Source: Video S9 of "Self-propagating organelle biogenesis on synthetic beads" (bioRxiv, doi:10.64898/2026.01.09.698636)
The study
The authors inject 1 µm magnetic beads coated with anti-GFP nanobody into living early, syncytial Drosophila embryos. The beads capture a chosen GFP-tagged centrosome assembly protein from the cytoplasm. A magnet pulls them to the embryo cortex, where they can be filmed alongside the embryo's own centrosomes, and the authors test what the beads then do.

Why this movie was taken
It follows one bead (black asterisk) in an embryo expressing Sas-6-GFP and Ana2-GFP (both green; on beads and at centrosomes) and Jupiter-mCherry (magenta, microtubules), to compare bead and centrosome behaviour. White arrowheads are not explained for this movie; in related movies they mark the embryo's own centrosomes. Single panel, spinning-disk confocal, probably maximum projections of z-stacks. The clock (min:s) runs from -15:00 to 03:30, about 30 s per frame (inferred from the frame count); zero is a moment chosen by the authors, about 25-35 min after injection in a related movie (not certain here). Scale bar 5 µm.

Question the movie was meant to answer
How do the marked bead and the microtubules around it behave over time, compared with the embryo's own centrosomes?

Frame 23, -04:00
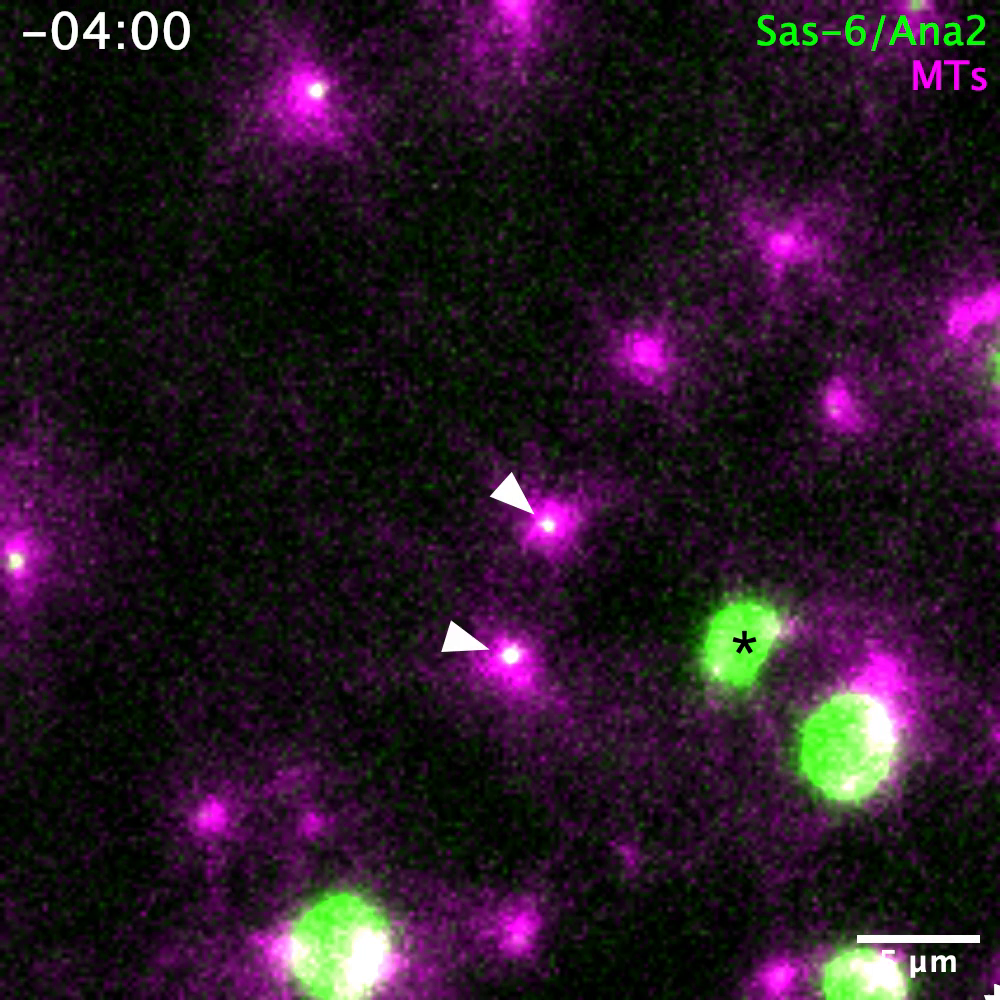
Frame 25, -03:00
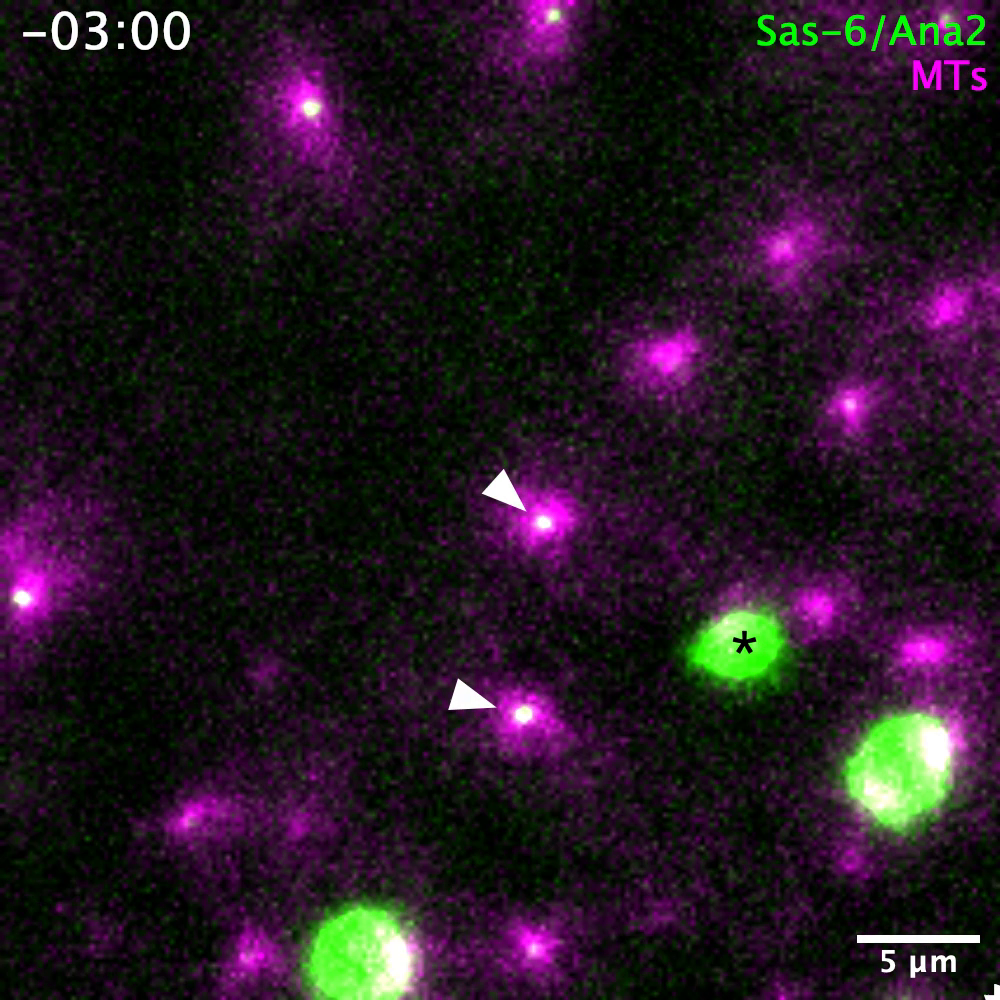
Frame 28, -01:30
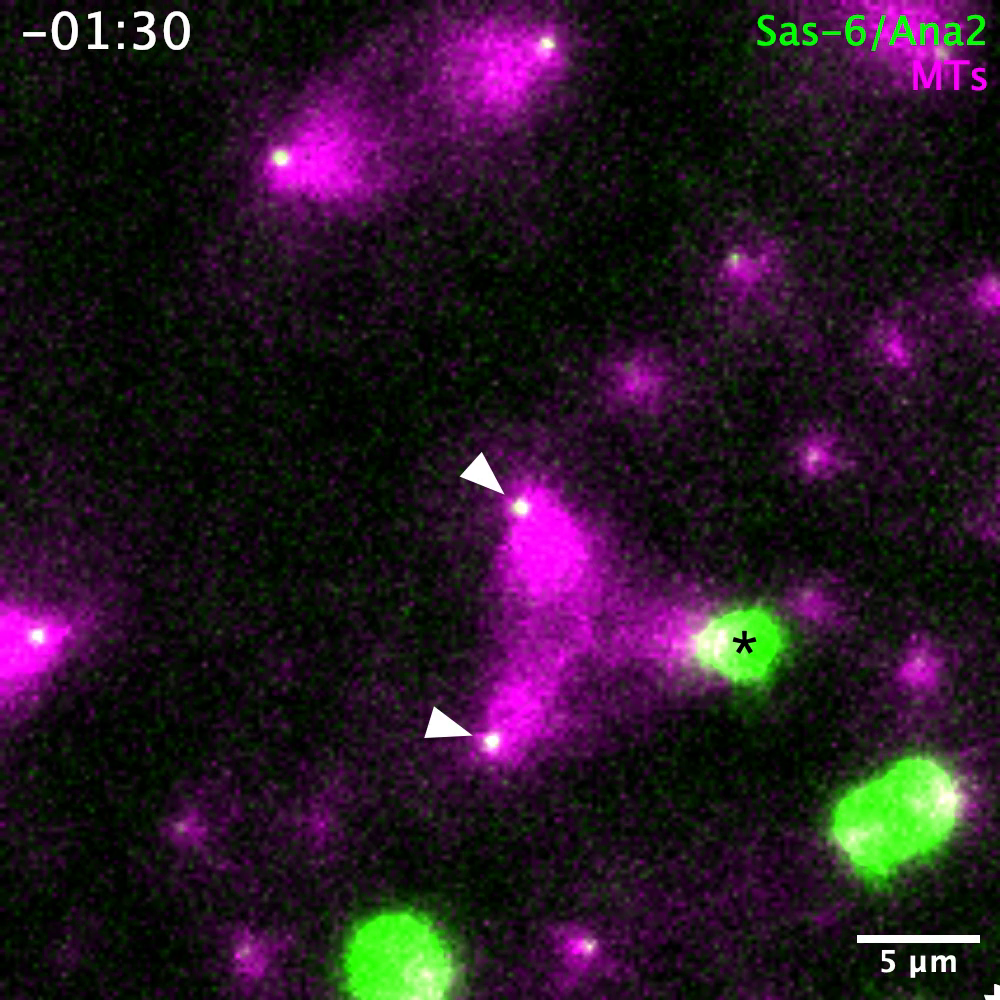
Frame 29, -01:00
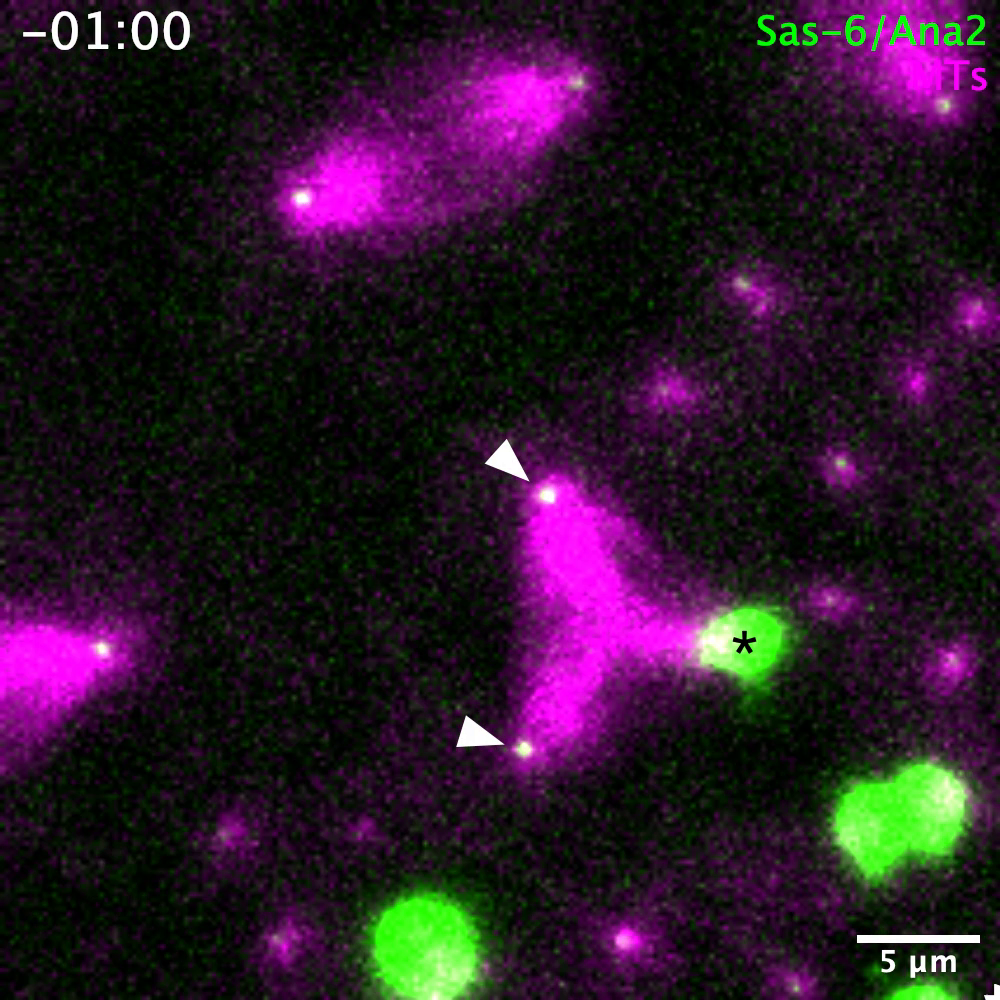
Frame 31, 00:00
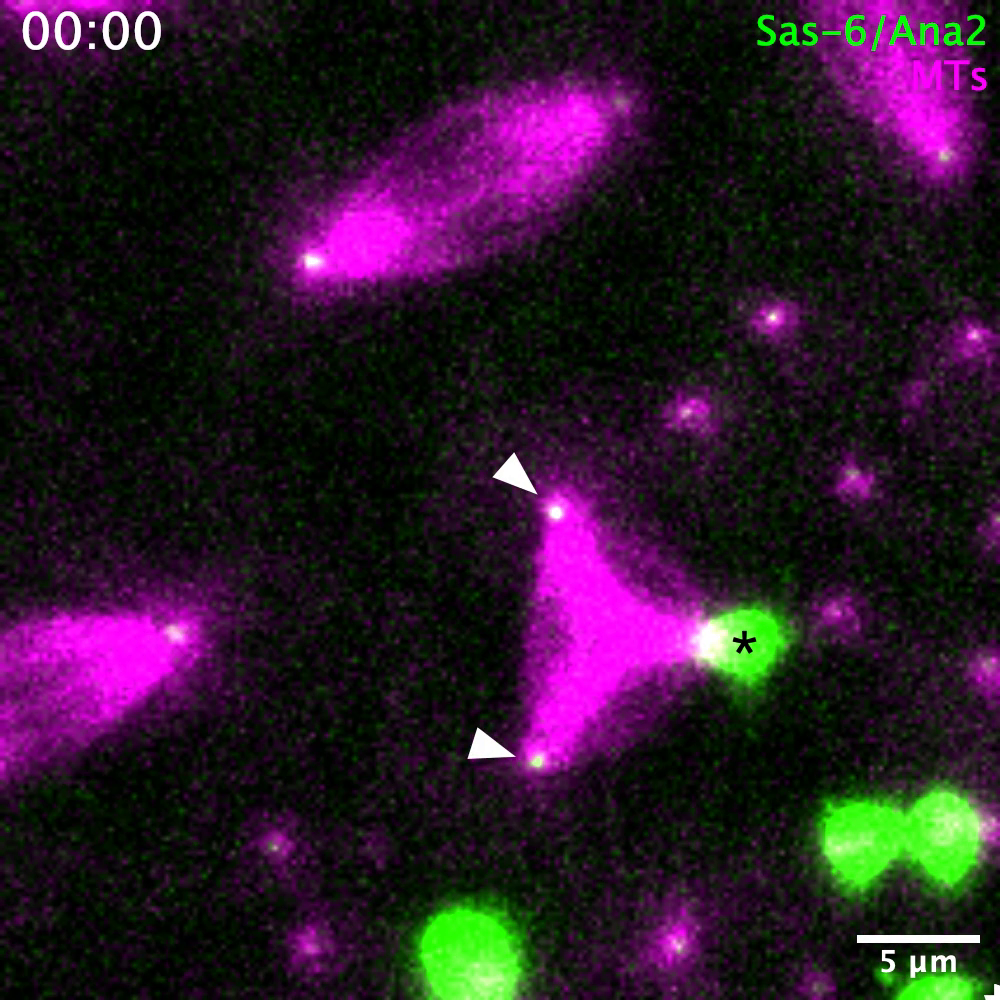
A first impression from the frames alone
The bead switches its microtubule-organising side toward the forming spindle before any bridge is visible. Seen: at -03:00 a focus lies just beyond the bead's far side. By -02:30 to -02:00 a bright Jupiter cap lies on the opposite, spindle-facing side, with little Jupiter in the gap. The bridge appears only at -01:30. Inference: chromatin-derived signals such as Ran-GTP may activate nucleation on the facing side, or the bead may rotate a pre-existing active patch toward the nucleus. Either means the pole is not made only by capturing finished spindle fibres. Thin microtubules below detection could have linked them earlier.

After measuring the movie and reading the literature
Bead gains microtubules on its nucleus-facing side
Protein-coated beads that become spindle poles in fly embryos gain microtubule signal just as the spindle starts (6 of 6 events) and usually, but not always, on the side facing the future spindle before a bright bridge appears (4 of 6), much as the embryo's own centrosomes do.

What could not be tested comes first. There is no DNA or envelope marker, the green bead is saturated so its rotation is hidden, and 30 s frames give no microtubule polarity. One of six events also went against a simple 'cap first' rule.

In S9 the marked bead does carry a cap towards the future spindle before a bright bridge. The focus beyond its far side at -03:00, though, is a particle that has just left the bead and persists on its own. What stays on the bead is weak and on its upper side; its direction moves through 99, 123 and 170 degrees at frames 25-27 (180 is towards the spindle) and its signal doubles at frame 27. The lead over the bright bridge is one frame, and the gap has already brightened two- to threefold. In that frame both endogenous centrosomes also gain signal and shift inward; of four free particles two fall and two rise slightly.

I then measured every pole-forming bead in the movies opened: S9, four events in S15 (two beads, two mitoses) and one in S4. Signal rises in six of six. A clear spindle-facing cap precedes the bright bridge in four. It is weak in one (S15 left, first mitosis). In one (S15 right, second mitosis) the bead brightens while still facing away and turns only as its two fans form. At least one centrosome brightens in the same frame in S9 and in both S15 mitoses; one of two lags a frame in the second. Two S15 beads away from spindles dim; S4's other beads are mixed. Directions were defined from the finished spindle, so timing is the evidence.

The simplest account, at about 80%, is ordinary: the bead acts as a centrosome when the nucleus opens. Fly-embryo spindles are known to form outwards-in from centrosomes within 30 s of envelope breakdown (PMC3898610), and Sas-6/Ana2 particles to form poles (PMC7328145). The source paper reports that these beads form poles; figures 2, 3, 5A, S2 and S3 and my text searches show no cap or timing. New here is only the side and timing at a synthetic surface.

Seen: the gain, the cap in four of six, the shared timing. Inferred: envelope breakdown. Untested: Ran-GTP, stabilisation, delivery from centrosomes, and rotation, although the old sector hardly dims as the facing one rises fourfold. That the pole is not made only by capturing finished fibres is supported for these events. EB1 comets at 2-5 s with an envelope marker, over many beads, would decide.

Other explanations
1. Bead turns a pre-existing patch (10-15%, or a contributor). For: direction moves 99, 123, 170 deg over 60 s. Against: total doubles, and the 120 deg sector barely falls (167 to 142) while 180 deg rises 57 to 240. Not excluded.
2. Ran-GTP or another chromatin signal activates nucleation on the facing side: one mechanism inside the best explanation (about 30%); untested, and its role in this embryo is called unclear (PMC4659922). S15 right bead gaining signal while facing away is against a purely local signal.
3. Cell-cycle rise on the bead first, direction later by capture or motor pulling (about 20%). For: S15 right bead, second mitosis. Against: 4 of 6 have the cap first.
4. Centrosomal microtubules reach the bead and pile up (about 10%). For: S9 gap already doubled at 27. Against: cap brightest at the bead; S15 left bead makes a fan with no opposite centrosome visible.
5. Projection, display or drift (under 5%).
Rivals 2 and 3 overlap with the best explanation, so figures do not sum to one.

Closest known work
Nearest: PMC3898610 (passages opened): natural fly-embryo spindles form outwards-in from centrosomes within 30 s of envelope breakdown, with tubulin influx. Same: embryo, timing, direction. Left as new: the same behaviour at a synthetic bead, with side and timing measured in six events.
PMC7328145 (passages opened): Sas-6/Ana2 particles make asters in step with centrosomes and compete to form poles. Same proteins and outcome; no cap timing in the passages read.
PMC4659922 (passages opened): Ran in fly mitosis; semi-open mitosis, envelope opens at the poles. Mechanism only.
PMC9910410 (passages opened): free asters join spindles in D. ananassae; no beads.
PMC3246454 (abstract only): RCC1 beads in frog extract; there the bead plays chromatin.

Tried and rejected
Far-side focus as the bead's earlier active side: rejected, a budded particle. 'Little Jupiter in the gap' at -02:00: rejected, already two- to threefold up. My first reading of S4 as no switch, and of S15 as one event: replaced by measurement, S4 gives a pre-bridge cap and S15 four events, one of them contrary. 'Free particles mostly dim' in S9: narrowed, two of four fall from 26 to 27 and two rise slightly, though all four are lower by 29-30 than at 25. 'Off-nucleus beads lose signal' as a rule: narrowed to two S15 beads; S4 mixed, S9 not measurable before 27. Bead rotation from green shape: unusable. S6 and S8: by eye only.

